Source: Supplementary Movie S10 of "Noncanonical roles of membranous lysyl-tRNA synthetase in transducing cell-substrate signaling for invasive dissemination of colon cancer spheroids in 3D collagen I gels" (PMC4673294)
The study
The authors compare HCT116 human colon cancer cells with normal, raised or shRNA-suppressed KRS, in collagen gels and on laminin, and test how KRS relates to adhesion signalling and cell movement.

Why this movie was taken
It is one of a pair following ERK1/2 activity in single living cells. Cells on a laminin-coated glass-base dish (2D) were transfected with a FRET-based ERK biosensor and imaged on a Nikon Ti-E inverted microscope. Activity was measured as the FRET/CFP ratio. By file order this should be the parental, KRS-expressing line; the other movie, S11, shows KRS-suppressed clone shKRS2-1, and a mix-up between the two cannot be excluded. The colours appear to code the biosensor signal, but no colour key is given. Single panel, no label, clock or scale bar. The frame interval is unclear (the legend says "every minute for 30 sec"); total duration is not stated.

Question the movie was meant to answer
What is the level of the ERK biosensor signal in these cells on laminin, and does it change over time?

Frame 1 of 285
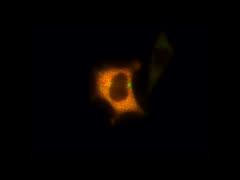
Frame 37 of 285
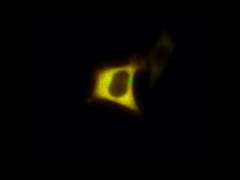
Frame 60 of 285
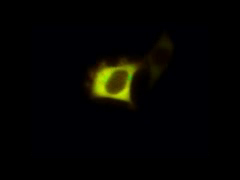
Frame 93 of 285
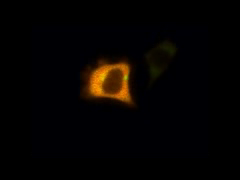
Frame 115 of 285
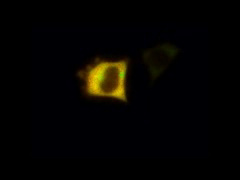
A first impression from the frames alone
Repeated cell-wide ERK-sensor pulses with fast rise, slower fall and progressively shallower troughs. Seen: the whole cytoplasm drifts to a trough near frame 60, shifts strongly within a few frames (60-81), relaxes to a shallower trough (about 122-130), climbs to a plateau (about 150-178), relaxes again (to about 219), rises (to about 251), dips slightly (about 267-275) and turns up again. Known: ERK pulses occur in epithelial cells, with Raf-MEK feedback able to reset them. HCT116 carries mutant KRAS, which might be expected to give steadier drive. Inference, assuming the usual display direction: the pathway stays excitable on laminin, and the rising trough level suggests increasing baseline drive or weakening reset. The movie was meant to report a level, so the dynamics may be the more informative result.

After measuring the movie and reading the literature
Known ERK oscillation; movie and plot disagree
The colour swings of this one colon cancer cell are real and are very likely the ERK-sensor oscillation the authors already plotted, but their plot goes up when the movie, by its printed colour key, goes down, so it cannot be told which half of each swing is the activity pulse.

What cannot be tested comes first. The movie holds only merged colour, so whether CFP and FRET move reciprocally is unknown. There is no dead sensor or inhibitor, and one parental cell can be scored. The neighbour is not a clean control: it reddens roughly when the main cell greens (r = 0.35-0.46, p 0.06-0.19). A common colour shift would give the same sign, but a processing effect is not excluded.

The observation itself stands, in one cell. Its cytoplasm drifts slowly towards yellow-green and returns quickly to orange or red: three slow limbs of 6-8.5 min and three fast limbs of about 3 min. None of 2,000 surrogates was as asymmetric. Four green extremes weaken in order, 69.5, 57, 45 and 38 degrees, the last being small. Three red extremes do not rise in step, so this is damping rather than a shown rising floor. The four quarters move together without lag. The file holds 121 distinct images; with the published 0-60 min stills, that means one every 30 seconds.

The finding is not new. The authors write that KRS-positive cells oscillate and plot it in Fig. S3. The colour trace follows that parental curve at r = 0.967, or 0.87-0.96 allowing for my reading errors; shifted or reversed curves fail. The one knockdown cell shows one slow reversal and no repeated fast swings, consistent with the authors but only one cell against one.

What is left is a contradiction. The key puts red at High. Yet 3 of 3 plotted peaks fall when this cell is greenest and 2 of 2 plotted troughs when it is reddest; the 10 min still is yellow-green while the curve is near its maximum. Either this parental curve or its display is upside down. The erratum does not address it. Fig. 3A stills follow the key in step with group means, and fast activation with slower relaxation is a familiar pulse shape, so I lean slightly to an inverted plot, about 60%.

So the first reader's interpretation cannot be settled. 'Fast rise, slower fall, shallower troughs' holds under the key; under the authors' plot it is slow rise, fast fall, declining peaks. Feedback reset and growing drive are untested. ERK pulses are established elsewhere, including intestinal epithelium. The deciding data are the raw two-channel images of this cell.

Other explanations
(1) Focus, illumination, bleaching, background or video compression. Against: multiple reversals, quadrants together, no splice, and the neighbour moves in the opposite sense, unlike a common colour shift. For: I earlier treated the neighbour as independent, and that is weaker than I stated. Its red extremes (frames 46-50, 131-134, 196) lie near the main cell's green extremes (56, 126, 220); r = 0.35-0.46, shift-null p 0.06-0.19 over four masks. An anticorrelated processing effect, or a second oscillating cell, is not excluded; the cell is dim and compressed. About 12%.
(2) Shape or thickness change. Low-threshold footprint r = 0.39, p 0.28; speed r = 0.51, p 0.08. For it: bright-pixel area r = -0.80, nuclear brightness r = -0.72 and edge sharpness r = -0.30 with hue; area and brightness depend partly on hue through the display. About 8% as main cause.
(3) Non-ERK sensor effects (pH, phosphatase, ion sensitivity): untested, not excluded. About 10%.
(4) Rising drive or weaker feedback reset: 4 ordered extremes in 1 cell, red extremes not rising, meaning flips with polarity. Under 10% as a supportable claim; mechanism wholly untested.
(5) 'parental1' is the neighbour: red/green r = 0.50 against 0.967 for the main cell. About 3%.

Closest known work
Nearest: PMC4673294 (opened), the source: same cell (about 93%), same oscillation already plotted. Left as new: only the polarity conflict, which concerns the figure, and a numerical description of asymmetry and damping in 1 cell.
PMC6220176 (opened, passages): single-cell ERK pulses from an excitable protrusion/Ras/PI3K network, oscillating under growth factor; I did not measure protrusions, only footprint and speed, neither significant.
PMC5988836 (opened, passages): spontaneous ERK pulses by FRET in intestinal epithelium and organoids; not HCT116 on laminin.
PMC8918804 (opened, passages): intermittent ERK oscillations in mouse ES cells, modal pulse about 6 min; slower here.
PMC7569415 (opened, passages): ERK activity in cells with single RAS isoforms including mutants; calls ERK activation pulsatile.
PMC4151532 (pulses of ERK, 2013): tried, not in the open collection.
PMC6387119 (abstract only): review, oscillatory ERK in epithelial sheets.
No paper found on HCT116 pulse shape in my searches.

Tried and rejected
- Splice or dropped frames: each image is only repeated 2-3 times, no jump beyond 8.9 deg.
- Neighbour as a clean independent control: withdrawn. It is weakly anticorrelated in activity sense with the main cell, p 0.06-0.19.
- Neighbour as a second oscillating cell: three red extremes seen, but too dim and compressed to claim.
- S10/S11 swap: S10 matches parental stills and trace, S11 the shKRS stills.
- Coupling to footprint or speed: not significant.
- Travelling wave inside the cell: zero lag.
- Matching S11 to one shKRS trace: not unique.
- Not runnable: raw-channel reciprocity, dead sensor, inhibitor, more parental cells.

